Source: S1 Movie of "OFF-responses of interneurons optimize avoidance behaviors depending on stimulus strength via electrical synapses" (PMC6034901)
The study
The authors ask how C. elegans responds to noxious stimuli of different strengths, and which neurons and genes are involved. They stimulate worms with light or with drops of high-osmolarity solution and score how the animals move.

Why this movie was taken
It shows the light-stimulation assay in the reference strain. Adult worms carry the light-gated channel ChR2(H134R) in ASH, sensory neurons that detect noxious stimuli, in a lite-1 mutant background (lite-1 mutants lack much of the worm's own response to blue light). In the assay, freely moving worms on an agar plate, fed the ChR2 cofactor all-trans retinal, are individually lit at the head for 2 s. The view is greyscale transmitted light, with the worm dark; no fluorescent marker is shown. Segments follow one another, with the light level printed at top left: the first frame reads 12.5% CFP and the last 100% CFP (the caption gives 25% for the weaker light, so that value is uncertain). No clock or scale bar is visible; frame interval is not stated.

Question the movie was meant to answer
How does a worm move when its ASH neurons are activated by light, and does this depend on light intensity?

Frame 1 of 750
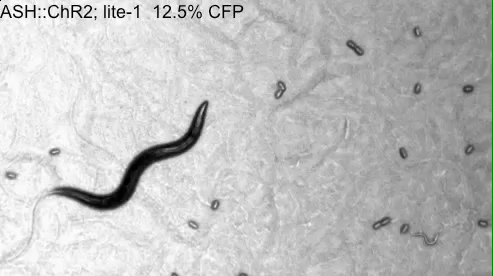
The adult hermaphrodite lies in the S-shaped posture of crawling, with shallow alternating dorsal and ventral bends along its body. Its finely tapered end leads into a groove in the agar or bacterial lawn, so that end is probably the tail, the blunter end is the head, and the worm has probably been moving forward; a single frame cannot prove direction. The bends come from body-wall muscle contracting on one side while the other relaxes. In earlier work, B-type motor neurons under the AVB and PVC command interneurons drive forward crawling, while A-type motor neurons under AVA, AVD and AVE drive reversal.

The two ASH neurons, with sensory endings at the nose, normally detect high osmolarity, harsh touch and repellents, and release glutamate onto the backward command circuit. Here ChR2, made functional by retinal, lets light depolarise ASH directly, and the lite-1 background reduces the worm's own photoresponse. The test is whether stronger ASH drive changes the reversal and any turn that follows, rather than merely triggering them.

No escape is evident yet: there is no deep body bend, and the weaker light level is only a label, so illumination itself cannot be confirmed. Scattered eggs and a small larva suggest an egg-laying population on this plate.

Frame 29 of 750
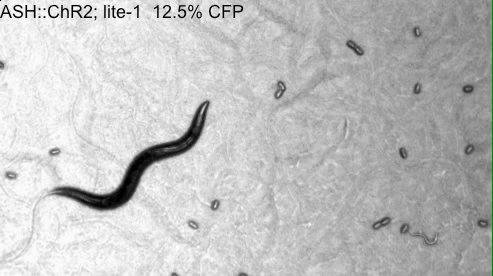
The adult is holding its posture almost still: its bends stay at the same places along the body and the tail end stays at the mouth of its track. No contraction wave is travelling in either direction, and at most the nose end shifts slightly. This is therefore a pause before any visible escape, and the earlier phrase "posture of crawling" describes a shape the worm has kept, not ongoing locomotion. Worms on food often pause this way, with the command circuit probably driving neither forward nor backward motion strongly.

Nothing here shows that ASH has been activated. ASH drive strong enough to recruit AVA would be expected to send bends from tail to head and push the worm back along its track. The pulse has probably not yet come on, although a weak response cannot be excluded.

Elsewhere the small larva shifts slightly, and a dark tip, possibly another worm, edges into view on the tail side, so the adult's stillness is its own.

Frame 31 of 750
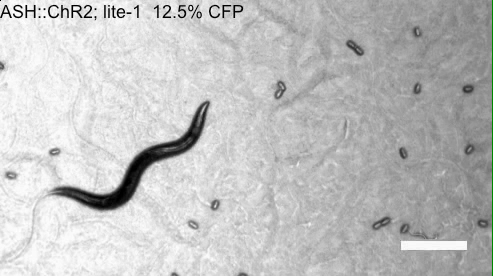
The adult is still paused: its bends have not travelled along the body, its tail end stays at the mouth of the track, and its nose does not withdraw. Backward crawling has therefore not begun. A solid, unlabelled bar has been added to the movie, most likely to mark the start of the light pulse, although a scale bar cannot be ruled out. It covers part of the small larva, so the larva's apparent shortening is not movement.

The agar around the head is no brighter than before, so if the bar does mark the pulse, the light itself has probably not quite reached the worm. ASH should then still be at rest. Once light arrives, ChR2 opens within milliseconds, but the worm reverses only after glutamate from ASH has shifted the command circuit toward AVA and A-type motor neurons have reorganised muscle contraction. Stillness here therefore does not mean that weak light has failed. The posture held now is the baseline for judging any response.

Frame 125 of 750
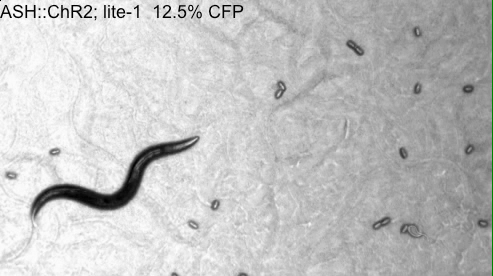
The worm has made a short reversal and then stopped, as expected if weak ASH drive shifted the command circuit toward AVA and the A-type motor neurons. The tail slid back down its old groove and the nose withdrew, while the bends stayed roughly fixed on the agar. Relative to the body, they therefore travelled from tail to head. This strengthens the head and tail assignment.

The bar marks the light pulse: a patch of agar over the front third of the worm brightens just after it appears and dims just after it goes. The patch reaches well behind ASH, so the light is not confined to the nose. Backing began within a few frames of the light and covered about 15% of body length. It had all but stopped while the light was still on, so the end of the light does not explain the stop. ChR2 desensitisation, synaptic adaptation or weak AVA recruitment could explain it, but the movie cannot separate them.

The head has straightened to one side of its old path, yet no deep omega-like bend follows and the worm keeps nearly its original heading. So far this is a brief retreat without a turn.

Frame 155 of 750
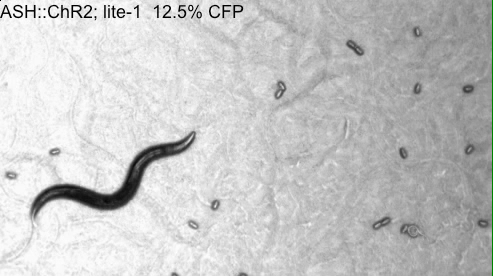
The worm has stopped reversing and now moves only its head, so the backward command has probably lapsed without forward crawling taking over. The tail stays where the retreat left it and the body bends hold their places, while the nose curls to one side, mostly early in the interval, then holds with little further change. Muscles on one side of the head are contracting, probably under head motor neurons such as SMD and RMD, which can bend the head while the body circuit is quiet.

The curl opposes the neck bend behind it, as in the normal alternation of an undulation. It could be the first bend of renewed forward movement or an exploratory head swing, but it has not yet propagated backward. It is also far too shallow and local to be an omega turn. With the light marker still absent, the weak pulse has so far produced a small retreat and a pause, with no real change of heading.

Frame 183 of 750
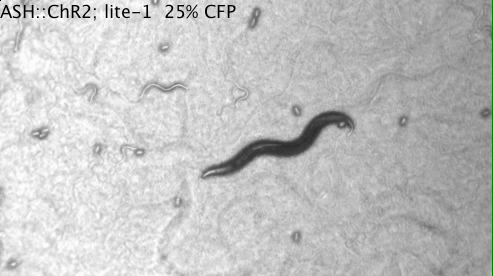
A new trial has begun with an adult in a different area, probably another individual, so its posture is not a continuation of the first worm's retreat. The light label now reads 25%, which suggests that the caption's value and the earlier 12.5% are separate intensities.

This worm is also pausing: its body bends stay fixed on the agar and no wave travels toward either end, so neither forward nor backward command neurons appear to be driving locomotion strongly. The thin, hooked end beside an egg is probably the tail, and the blunter, paler end the head. Only that head end moves, dipping slightly to one side late in the interval, probably a local swing by head and neck muscles rather than withdrawal.

No light marker has appeared, so nothing here can be credited to ASH. This is the baseline for asking whether stronger ASH drive gives a longer reversal or a turn.

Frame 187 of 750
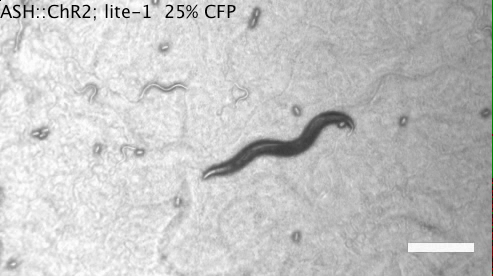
The light pulse has just begun at the 25% level, and the worm has not yet started to back up. The bar comes on at the start of this interval and the agar then brightens over roughly the front three quarters of the body, so the beam reaches far more of this worm than of the first. The body bends and the hooked tail beside the egg hold their places, so no contraction wave is running from tail to head.

Only the nose moves, by a very small amount. It continues the dip that began before the marker, so it could be the same spontaneous head swing; the first pull of a withdrawal cannot be excluded, but the neck and body behind it have not followed.

ASH is probably depolarised already, because ChR2 opens within milliseconds. Recruiting AVA and the A-type motor neurons, then building force in body-wall muscle, takes longer, so these few frames say nothing yet about whether the stronger light gives a stronger escape.

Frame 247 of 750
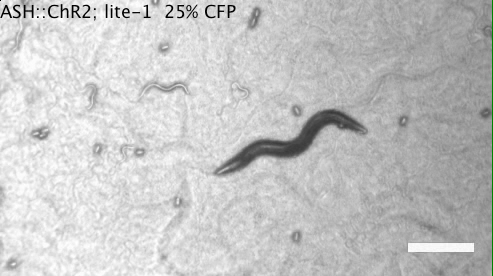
The worm has begun a slow retreat while the light marker is still on, as expected if ASH has shifted the command circuit toward AVA and the A-type motor neurons. The nose draws back along the neck and the hooked tail unfolds and pushes past the egg, while the main bends hold their places on the agar. The body therefore slides backward through its bends, and tail unfolding alone cannot explain the withdrawal. The head and tail assignment is strengthened.

Most nose withdrawal comes in the first half of the interval, then slows to a creep, for a total of about 6–9% of body length. Because the light persists, its offset did not cause the slowing; ChR2 desensitisation, synaptic adaptation or modest AVA recruitment are possible causes.

The nose briefly flexes to the opposite side and swings back, a shallow head bend and not a turn. So far, 25% light gives no stronger escape than the first trial: this worm retreats less far than the 12.5% worm did, so between these two animals the response does not rise with the light level.

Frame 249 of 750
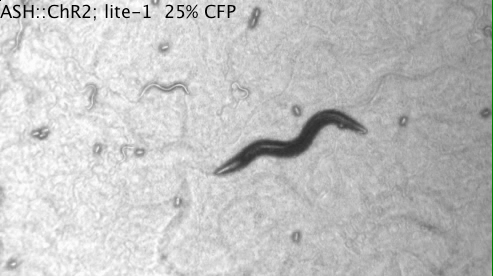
The light pulse has just ended, and the worm simply holds the posture in which its retreat had nearly stalled. The marker is gone and the lit agar has dimmed, yet the nose, the body bends and the tail pushed past the egg all stay in place, so light offset brings no immediate rebound into forward crawling and no turn.

The light lasted a little over 60 frames. If that is the stated 2 s pulse, the movie runs at roughly 30 frames per second, and the withdrawal seen earlier fell mostly within the first second of light. It also makes this interval less than a tenth of a second. ChR2(H134R) is known to close within tens of milliseconds, so ASH is probably starting to repolarise, but activity in AVA and the A-type motor neurons could outlast it. The stillness therefore cannot show whether the backward command has ended; the next second or so should show whether the worm resumes backing, turns or moves forward.

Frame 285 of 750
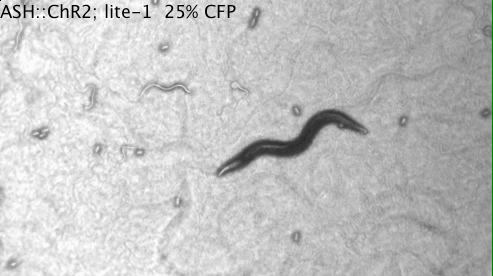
With the stimulus over, the worm stays paused for roughly another second, so the backward command has probably lapsed without the forward circuit taking over. The main bends keep their places and no wave runs along the body. At most, the tail creeps very slightly further past the egg, perhaps the last of the retreat as muscle tension relaxes. If AVA activity outlasted the pulse, as the last note allowed, it was too weak to drive clear further backing.

The only distinct movement comes at the end, when the nose tip flexes quickly to one side and draws in slightly. The neck behind it barely moves, so this is probably a local head swing by head muscles rather than a new reversal or the start of an omega turn. It comes about a second after light offset, and may be spontaneous.

This trial so far repeats the 12.5% pattern: a small retreat, a pause and no change of heading.

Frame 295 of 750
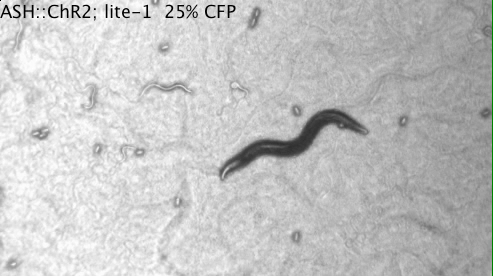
The worm is still paused and keeps bending only its head, so neither backing nor forward crawling has resumed in this roughly third of a second. The nose swing that began at the end of the last interval continues in the same direction, mostly in the first few frames and then more slowly, and leaves the tip more hooked. The main bends and the tail past the egg stay in place, so the slight inward shift of the nose comes from curling, not from another retreat.

Head muscles on one side are probably shortening under motor neurons such as RMD and SMD while the A- and B-type body motor neurons stay too quiet to move the trunk. The curl bends the same way as the neck behind it, unlike the opposing curl in the first trial. It could be an exploratory swing or the first step of a turn, but it remains far too shallow for an omega bend, and the frames cannot link it to the earlier ASH activation.

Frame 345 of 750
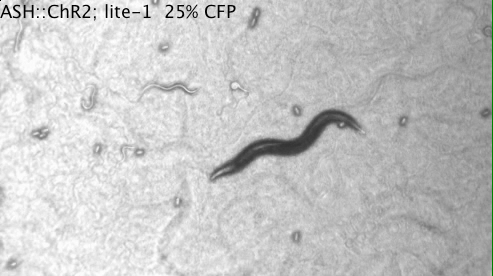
The worm is leaving its pause and starting to creep forward, so the balance has probably shifted from AVA toward the forward circuit of AVB, PVC and B-type motor neurons. The hooked nose first straightens and swings to the opposite side, holds there briefly, then swings back partway while reaching farther ahead. Uncurling alone could explain much of that advance, but the tail is also drawn in slightly, mostly in the second half, while the main bends keep their places on the agar. The body is therefore sliding forward through its bends, by only a few percent of its length, reversing part of the earlier retreat.

The alternating nose swings probably reflect head muscles driven by RMD and SMD. Because the curl unwinds, the last note's idea that it might begin a turn is now unlikely.

At the estimated frame rate this is about three seconds after light offset. The 25% trial has so far given a small reversal, a pause and slow forward movement on nearly the original heading, with no omega turn.

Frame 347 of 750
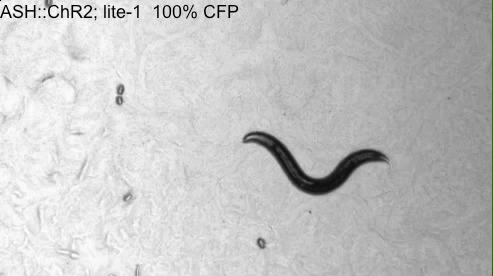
A third trial has begun, now at 100% light, with an adult in a different area and probably another individual, so its posture is not a response by the 25% worm. That earlier recording ends during slow forward creep, which leaves any later turn by that worm unseen.

This adult holds a deeper undulation than the last one, with body-wall muscle shortened along the inside of a strong mid-body bend and opposite bends toward both ends. The blunter end, with a paler region that is probably the pharynx, is likely the head; the finely pointed end is likely the tail. One posture cannot show whether the worm is crawling forward, backing or pausing.

No light marker is present, so the deep bend cannot be credited to ASH and is far from an omega turn. It is the baseline for asking whether maximal ASH drive recruits AVA long enough for a longer reversal and adds a turn, which neither weaker trial showed.

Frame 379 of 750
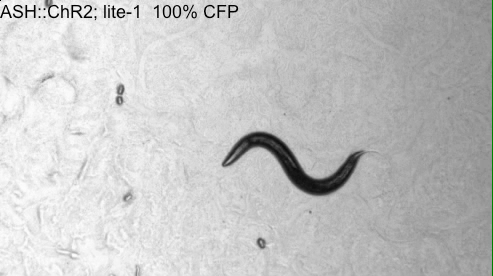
The worm crawls forward for about half a second and then nearly stops, so the forward circuit of AVB, PVC and B-type motor neurons was probably active before any stimulus. The head leads into a fresh bend while the pointed tail draws in by roughly a tenth or more of body length, leaving what is probably a thin groove where it lay. The main bends stay put on the agar, so relative to the body they pass from head to tail. This settles the last note's open question and supports its head and tail assignment.

Most of that travel comes in the first half of the interval. After that the tail holds still and only the head continues, uncurling and reaching slightly outward, probably through head muscles driven by SMD and RMD.

No light marker has appeared, so the slowing is probably spontaneous and not an ASH response. Unlike the two earlier worms, this one was moving shortly before its pulse, a difference in starting state to remember when comparing responses.

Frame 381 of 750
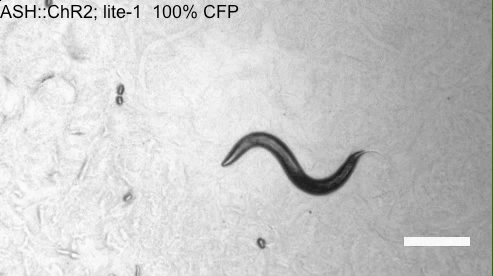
The full-strength pulse has just reached the worm, and the animal has not yet responded. The marker bar is on, and the front half of the body and the agar around it look brighter while the rear stays dark. This is extra light from the stimulus, not a change in the tissue. The agar brightens about three times as much as at 25% and five times as much as at 12.5%, so the printed levels do follow the dose delivered. The beam falls on the head, where ASH lies, but also well behind it.

The nose, main bends and pointed tail keep their places, so no backing or turn has started in less than a tenth of a second at the estimated frame rate. ChR2 is probably already depolarising ASH more strongly than before, but recruiting AVA and building muscle force takes longer. Because the worm had nearly stopped before onset, its stillness now cannot be credited to the light. This posture is the baseline for the maximal response.

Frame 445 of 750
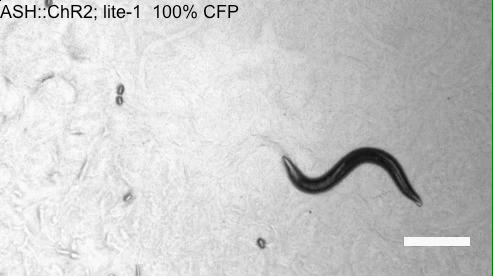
The worm makes a sustained reversal during the full-strength light, so strong ASH drive has probably recruited AVA and the A-type motor neurons more effectively than in either weaker trial. The nose draws back over the old front bend while the tail pushes into new agar, and both travel roughly 40% of body length. The middle bend stays nearly fixed on the agar and a new opposite bend forms behind it as the tail moves back, so bends pass from tail to head relative to the body.

Backing starts within about a tenth of a second and is fastest at once, then comes in surges. It nearly stalls late in the interval, then picks up again with the light still on, so the slowing is not a lasting stop as in the weaker trials. The lit patch does not follow the worm: the nose stays inside it throughout, but little more than the front tenth of the body is still lit at the end.

The nose follows the body's track without wide swings. In other work, tyramine from RIM suppresses head swings during reversals [PMC3614513], which could apply here. No omega turn has appeared. One worm per light level, each starting differently, only suggests intensity dependence.

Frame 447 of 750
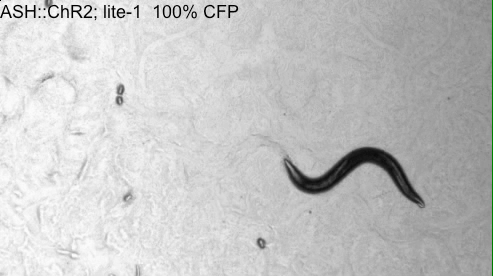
The full-strength pulse has just ended, and the worm is still backing, so the reversal command in AVA and the A-type motor neurons is not cut off at once. The marker is gone, and the agar beside the nose dims together with roughly the front fifth of the body; the rest had already backed out of the beam. The nose draws a little farther back along its track while the tail pushes out by a similar small amount, about one to two percent of body length, and the main bends stay fixed on the agar.

This continues the renewed backing seen before offset. At the 25% level, by contrast, the worm had already nearly stalled when the light ended. Less than a tenth of a second has passed, so residual ASH output, persistent AVA activity or muscle force already under way could each explain the motion. The frames that follow must show whether backing outlasts the pulse and whether a turn ends it; no omega bend has begun.

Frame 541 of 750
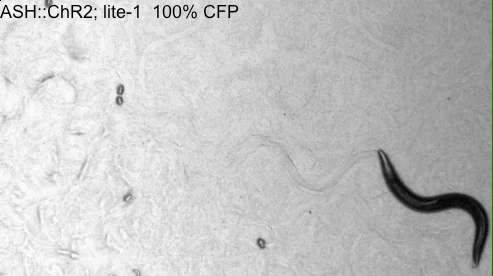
The worm keeps backing for the whole interval, about three seconds after the pulse at the estimated frame rate. This answers the last note: the reversal clearly outlasts the light. The nose retraces the old body path, leaving a groove in the agar, and the tail pushes out by a similar amount, roughly two thirds of a body length. Backing never stops, though it slows somewhat early on and then picks up.

Existing bends stay fixed on the agar while the tail adds new ones, the latest quite deep, so A-type motor neurons are probably still driving waves from tail to head. ChR2(H134R) should have closed long ago, so the drive is more likely sustained by AVA and its partners, or by slow transmission from ASH, than by ongoing photocurrent.

The retreat now exceeds a body length in total, far more than either weaker trial gave. The body axis has rotated as the tail curved, but the head makes no omega bend.

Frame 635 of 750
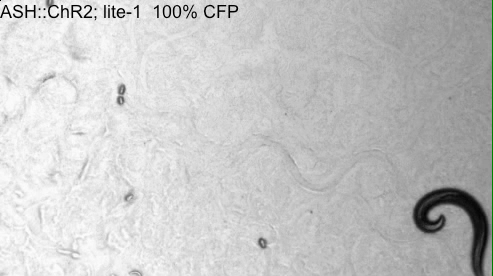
The worm ends its reversal and begins an omega-like turn, so the circuit has probably switched from AVA-driven backing to a deep one-sided head and neck contraction. For roughly the first second the nose still retraces its groove. It then leaves the old path, swings to the opposite side and curls steadily tighter, until the nose points back along the body inside a coil of the front part.

The outer edge of the curl stays nearly fixed on the agar as more body enters it, so the bend is passing backward from the head. Late in the interval the rear of the body narrows where it leaves the view, as its tapering end is drawn in, so forward movement has begun. In other work, the head motor neurons SMD and RIV are active in such turns, most strongly in ventral ones, and tyramine from RIM is needed for the normal sequence of reversal and turn [PMC13246447]; the ventral side cannot be identified here.

The turn starts over four seconds after the pulse, and neither weaker trial showed one. It is not complete, so the final heading is still open.

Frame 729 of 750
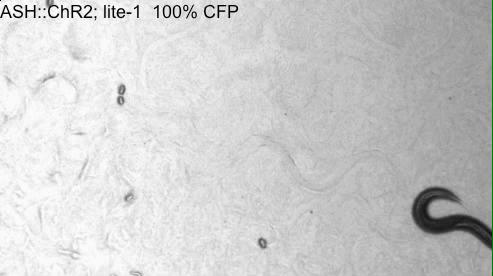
The worm completes its omega turn and crawls away forward, so B-type motor neurons under AVB and PVC have probably taken over from AVA. The nose meets its own trunk, slides along the inner side and runs beside the tail, then passes it as the tail is drawn in. The outer edge of the loop stays nearly fixed on the agar while successive parts of the body pass through it, until only the rear remains curled. The tail comes back into view and trails forward along its own groove, as it should in forward crawling.

The neck makes an opposite bend as the head leaves, so normal undulation is returning. The front of the body now heads nearly opposite to its pre-pulse direction, which would carry a worm away from a noxious source ahead.

The turn ends about nine seconds after the pulse, long after ChR2 should have closed, so persistent circuit activity probably carried it. The 12.5% recording stops only about two seconds after light offset and the 25% recording about three, so neither can exclude a later turn, although the 25% worm had already begun creeping forward.

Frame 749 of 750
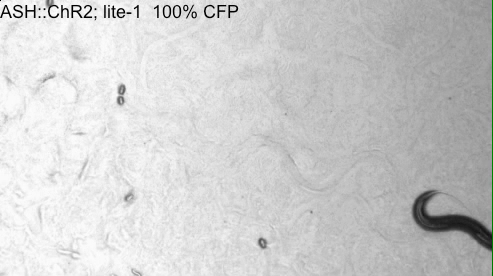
The worm keeps crawling forward out of its turn, so the forward circuit of AVB, PVC and B-type motor neurons probably remains in control. The pointed tail slides around the remaining loop by roughly a tenth of body length, fastest at first and then more slowly, leaving a thin line that is probably its groove. Pale internal features in the trunk advance too, so the whole body is moving, not just the tail. The loop's outer edge stays nearly fixed on the agar, as it should when a bend passes toward the tail and muscle there relaxes in turn. The head is out of view, so its final heading cannot be followed.

Across the three recordings, maximal ASH activation gave a long reversal, an omega turn and escape in nearly the opposite direction, whereas weaker light gave brief retreats. This fits stronger recruitment of the backward and turning circuits at full light, but not a smooth grading, since the 12.5% worm backed farther than the 25% worm. One trial per level, different starting states and no control without retinal cannot prove it.

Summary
ASH detects noxious stimuli and drives backward locomotion; here ChR2 lets light activate it directly. In earlier work, AVA and A-type motor neurons drive reversal, while AVB, PVC and B-type motor neurons drive forward crawling. Three recordings, probably of three worms, follow one another. Times assume that the light, on for 62–68 frames, is the stated 2 s pulse, giving slightly over 30 frames per second. The lit patch of agar shows that the dose rises with the printed level, and that the beam covers the head and a third to three quarters of the body at onset.

At 12.5% (light about frames 33–99), a paused worm backed about 15% of its length, then stopped and moved only its head. At 25% (light about frames 186–248), the worm withdrew by 6–9% of its length, paused, and crept forward by frame 345. At 100% (light about frames 381–446), the worm began backing within about a tenth of a second, reversed about 40% of its length during the pulse and continued for some four seconds afterward, for about one and a quarter body lengths in all. It then made an omega turn, completed by about nine seconds after the pulse, and crawled away nearly opposite to its original heading.

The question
Partly answered. At each level the worm backed up after light onset, as expected if ASH activation drives avoidance. The response differed in scale and form: brief retreats at 12.5% and 25%, but at 100% a long reversal (381 to about 573), then an omega turn and forward escape (to 749). This suggests a step between weak and full light rather than a smooth rise, since the 12.5% worm backed farther than the 25% worm. It is not proof: there is one recording per level, the 100% worm had been crawling just before its pulse, the weaker recordings end about two (12.5%) and three (25%) seconds after light, and no control without retinal is shown. In the paper's companion movie, lin-32 lite-1 worms with the same channel did not back up at 12.5% or 25%, so weak light alone need not cause retreat, although the lin-32 mutation could be the reason.

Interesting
First, the strong reversal outlasts the light by about four seconds, although ChR2(H134R) closes within tens of milliseconds. Persistent AVA activity or slow transmission could sustain it; in other work, glutamate and tyramine from RIM lengthen reversals [PMC8570696] and the peptide FLP-18 sets their length through AVA [PMC5965667]. The persistence is clear in this worm; its cause is a guess. Calcium imaging of ASH, AVA and RIM, and mutants such as tdc-1, flp-18 or unc-31, could separate these.

Second, both weak retreats nearly stall before the light ends, whereas full-strength backing slows but picks up again. ChR2 desensitisation, synaptic adaptation or subthreshold AVA recruitment could explain this. I am moderately sure of the pattern. Varying pulse length and intensity while imaging ASH would test it.

Third, the nose follows the body's track without wide swings during the strong reversal, yet leaves its old path at 12.5% and flexes briefly at 25%. Strong ASH drive may recruit RIM, whose tyramine suppresses head swings in other work [PMC3614513]. I am not very sure, from one worm each. Scoring head swings across intensities in wild type and tdc-1 or lgc-55 mutants would test it.

